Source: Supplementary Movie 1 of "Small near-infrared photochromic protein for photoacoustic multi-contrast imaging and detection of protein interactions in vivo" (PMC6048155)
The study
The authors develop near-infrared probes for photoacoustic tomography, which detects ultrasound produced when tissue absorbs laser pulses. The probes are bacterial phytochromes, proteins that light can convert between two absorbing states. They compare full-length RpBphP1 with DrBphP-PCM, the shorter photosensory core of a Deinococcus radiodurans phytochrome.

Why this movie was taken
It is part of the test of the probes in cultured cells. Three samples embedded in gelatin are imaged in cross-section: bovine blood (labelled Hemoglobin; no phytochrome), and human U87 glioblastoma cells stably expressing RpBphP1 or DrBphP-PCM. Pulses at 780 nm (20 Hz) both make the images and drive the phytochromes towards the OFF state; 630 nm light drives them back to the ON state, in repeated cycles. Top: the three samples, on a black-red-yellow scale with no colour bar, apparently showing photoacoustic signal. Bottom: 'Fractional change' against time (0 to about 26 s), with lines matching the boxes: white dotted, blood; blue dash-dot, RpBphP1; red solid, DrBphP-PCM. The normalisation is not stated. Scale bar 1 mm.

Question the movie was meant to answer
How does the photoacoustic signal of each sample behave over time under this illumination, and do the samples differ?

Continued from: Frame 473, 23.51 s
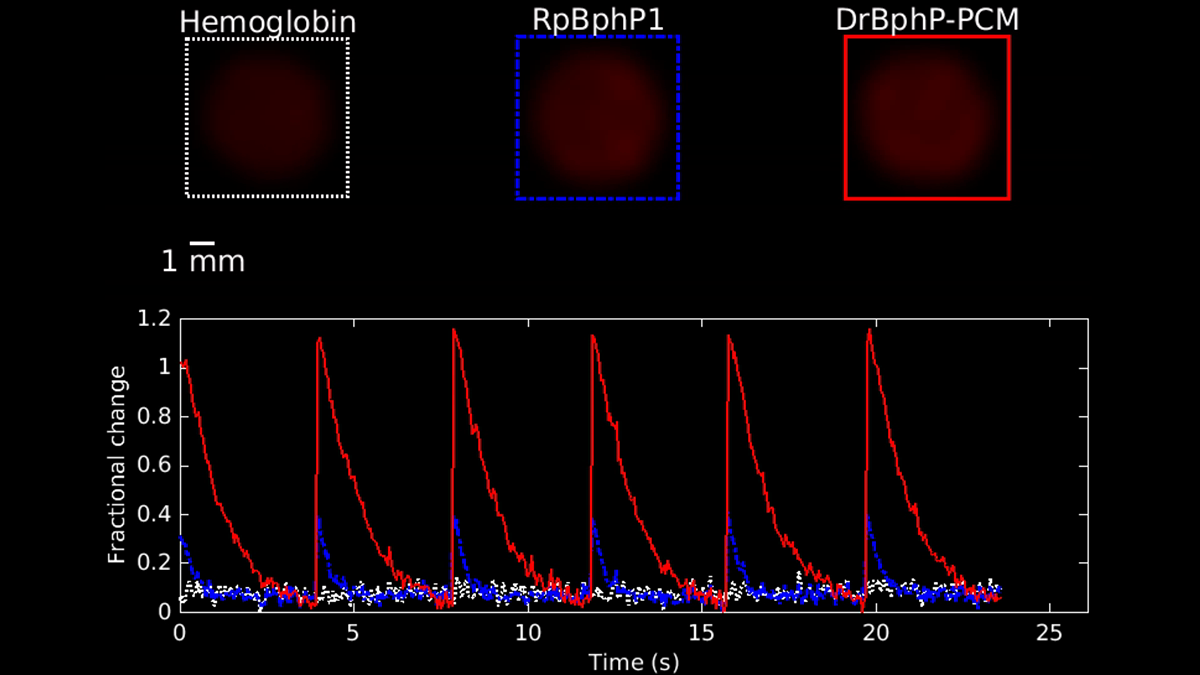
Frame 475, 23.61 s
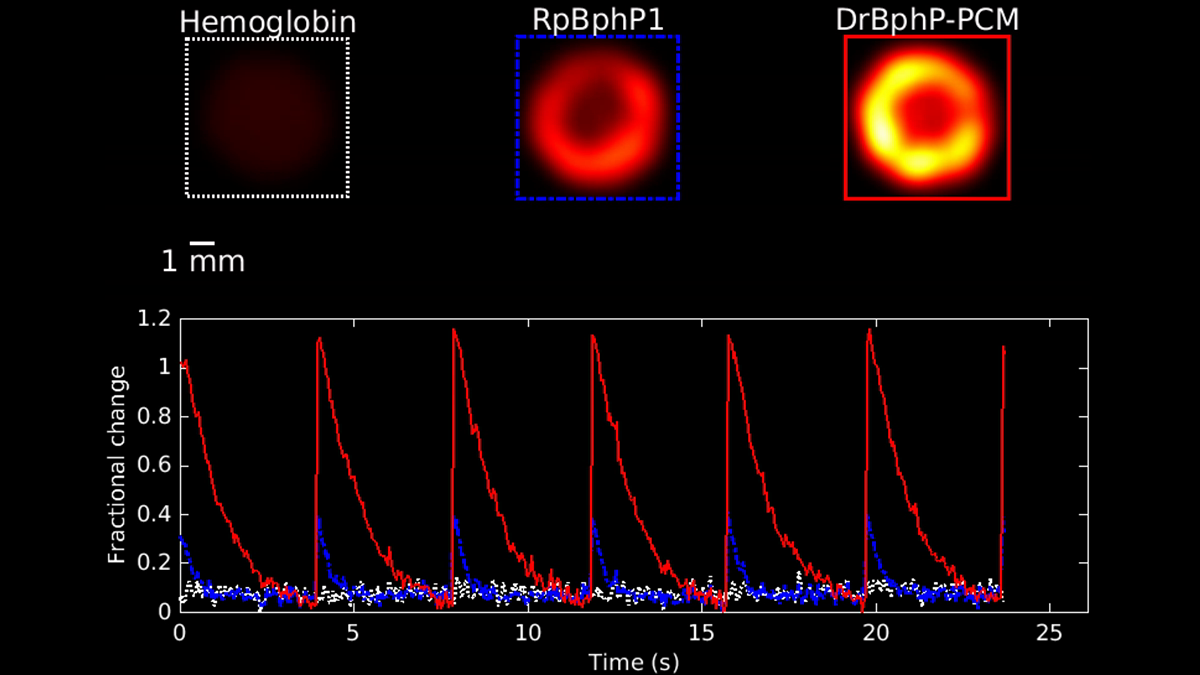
The phytochromes in both cell samples have been switched ON for a sixth time, as 630 nm light turns the accumulated Pr back into Pfr that absorbs the 780 nm pulses. At 23.56 s, DrBphP-PCM rises in one plotted step from its floor to about 1.09 and RpBphP1 to just over 0.3, reaching about 0.34 by 23.61 s, with both rims restored, while blood stays faint. Human cells could not make and load this much new phytochrome within one cycle, so the same molecules must be cycling between the two states.

Both peaks are below the earlier levels of 1.12–1.15 and about 0.4. A shared shortfall points first to pulse energy or a slightly shorter 630 nm exposure; some loss of switchable protein in both samples cannot be excluded. For DrBphP-PCM the difference is no larger than the step between neighbouring points seen at the fifth reset, and the cell images are nearly as bright as after earlier resets, so fatigue is not shown. By 23.61 s its signal has slipped slightly rather than risen, so continued slow relaxation into Pfr again gains no support. One small step does not establish a seventh decline.

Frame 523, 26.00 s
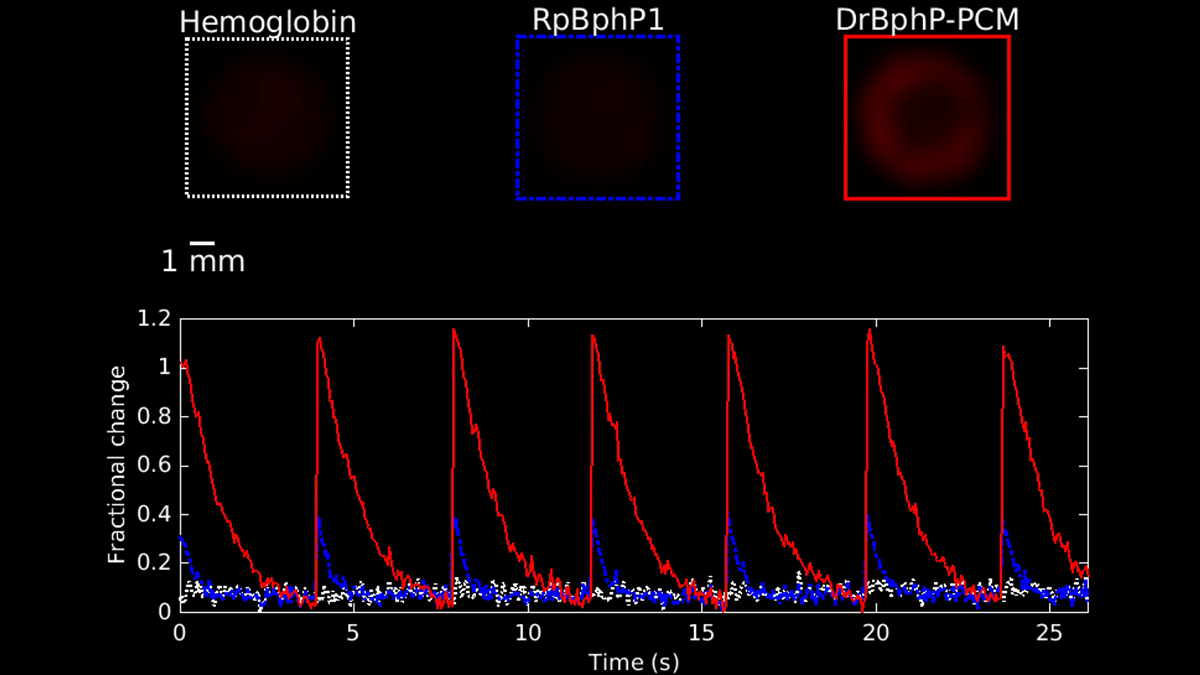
The 780 nm pulses convert Pfr to Pr for a seventh time, and the two proteins still differ in speed after six resets. RpBphP1 falls from about 0.34 to close to blood level in roughly 1 s, losing its rim by 24.8 s. DrBphP-PCM pauses briefly near 1.05, halves in about 1 s (20 pulses), and reads about 0.3 by 25.2 s. Blood shows no such decay. In the last two images all three samples dim together without a matching drop in the traces, which is an end effect of image smoothing, not switching.

The movie ends with this switch incomplete: DrBphP-PCM still reads about 0.15–0.2 and keeps a faint rim. At 4–5% lost per pulse, some 50 pulses should leave about 8–13% of its switchable Pfr, which fits once the floor is added. Its rate therefore shows no clear fatigue, although the slightly low last peaks cannot exclude a small loss.

Overall, DrBphP-PCM gives the larger, slower signal change, RpBphP1 the smaller, faster one, and hemoglobin none. The rate difference probably reflects switching per pulse, but the amplitude difference could also come from cell density, expression or biliverdin loading.

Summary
Biliverdin made by the U87 cells gives each phytochrome two light-switchable states. Pfr (ON) absorbs the 780 nm imaging pulses and turns them into heat and ultrasound, whereas Pr (OFF) absorbs them weakly. The same pulses convert Pfr to Pr, so imaging gradually switches the probe OFF.

From 0 s, RpBphP1 falls from about 0.3 to blood level within 0.8 s. DrBphP-PCM falls from about 1.0, halves in about 1 s and nears its floor by 2.9 s. Light at 630 nm then regenerates Pfr, and both signals return in one plotted step at about 3.93, 7.82, 11.80, 15.69, 19.67 and 23.56 s. DrBphP-PCM recovers to about 1.09–1.15, and RpBphP1 to about 0.4 five times and 0.34 the last time. Such repeated recovery shows mainly reversible photochemistry rather than bleaching. The seventh decline is incomplete at 26.00 s. Hemoglobin, which has no such photocycle, fluctuates near 0.1. Its image averages slightly brighter in the first second after each reset, a change tens of times smaller than that of DrBphP-PCM and possibly leakage from the bright samples.

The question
The samples clearly differ. Blood stays nearly flat, RpBphP1 gives a small, fast decay, and DrBphP-PCM a larger, slower one; both phytochromes recover six times. At 19.72 s both are ON. At 13.95 s RpBphP1 has reached blood level while DrBphP-PCM still has signal and a rim. At 7.77 s both traces are at their floors, and the plot at 26.00 s shows all seven declines.

The movie answers the question clearly for these samples, but only partly explains why they differ. Cell density, expression and biliverdin loading are unknown, the normalisation is unstated, and there is one sample of each. The images appear smoothed over about five pulses, so the faint brightening of both cell samples just before each reset is not early Pfr. The abrupt recovery does not measure ON-switching speed, because the 630 nm exposure is probably missing from the time axis.

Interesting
First, RpBphP1 loses about 11–14% of its switchable signal per pulse. DrBphP-PCM loses about 3% over the first ten pulses and 4–5% later. The difference repeats in every cycle, and the paper's second movie shows the same order in two brain tumours normalised to similar starting signals (high confidence). A lower chance of Pfr conversion is a probable cause; related constructs suggest that DrBphP switches less efficiently from Pfr to Pr than from Pr to Pfr (PMC6408446). Unequal illumination could contribute. Purified proteins at matched absorbance and light dose would test this, and comparing full-length and core versions of each would show whether truncation matters.

Second, both phytochromes start lower (about 1.0 and 0.3) than after most resets. Uncounted 780 nm exposure could have depleted Pfr beforehand; incomplete priming fits RpBphP1 poorly because it rests in Pfr. In the brain tumours the first DrBphP-PCM peak is instead the highest, so this is not general. I am moderately sure of the difference but not its cause. Dark-adapted samples, with every pulse recorded and priming varied, would separate these.

Third, a compact bright spot appears in blood at the 19.67 s reset, drifts about 1.2 mm outward and fades by about 22.5 s. It is probably a clump of red cells or another absorber moving in liquid blood, and its sudden arrival suggests unplotted time at the reset. The event is clear, but its nature is a guess; a still blood sample and raw time stamps would test it.

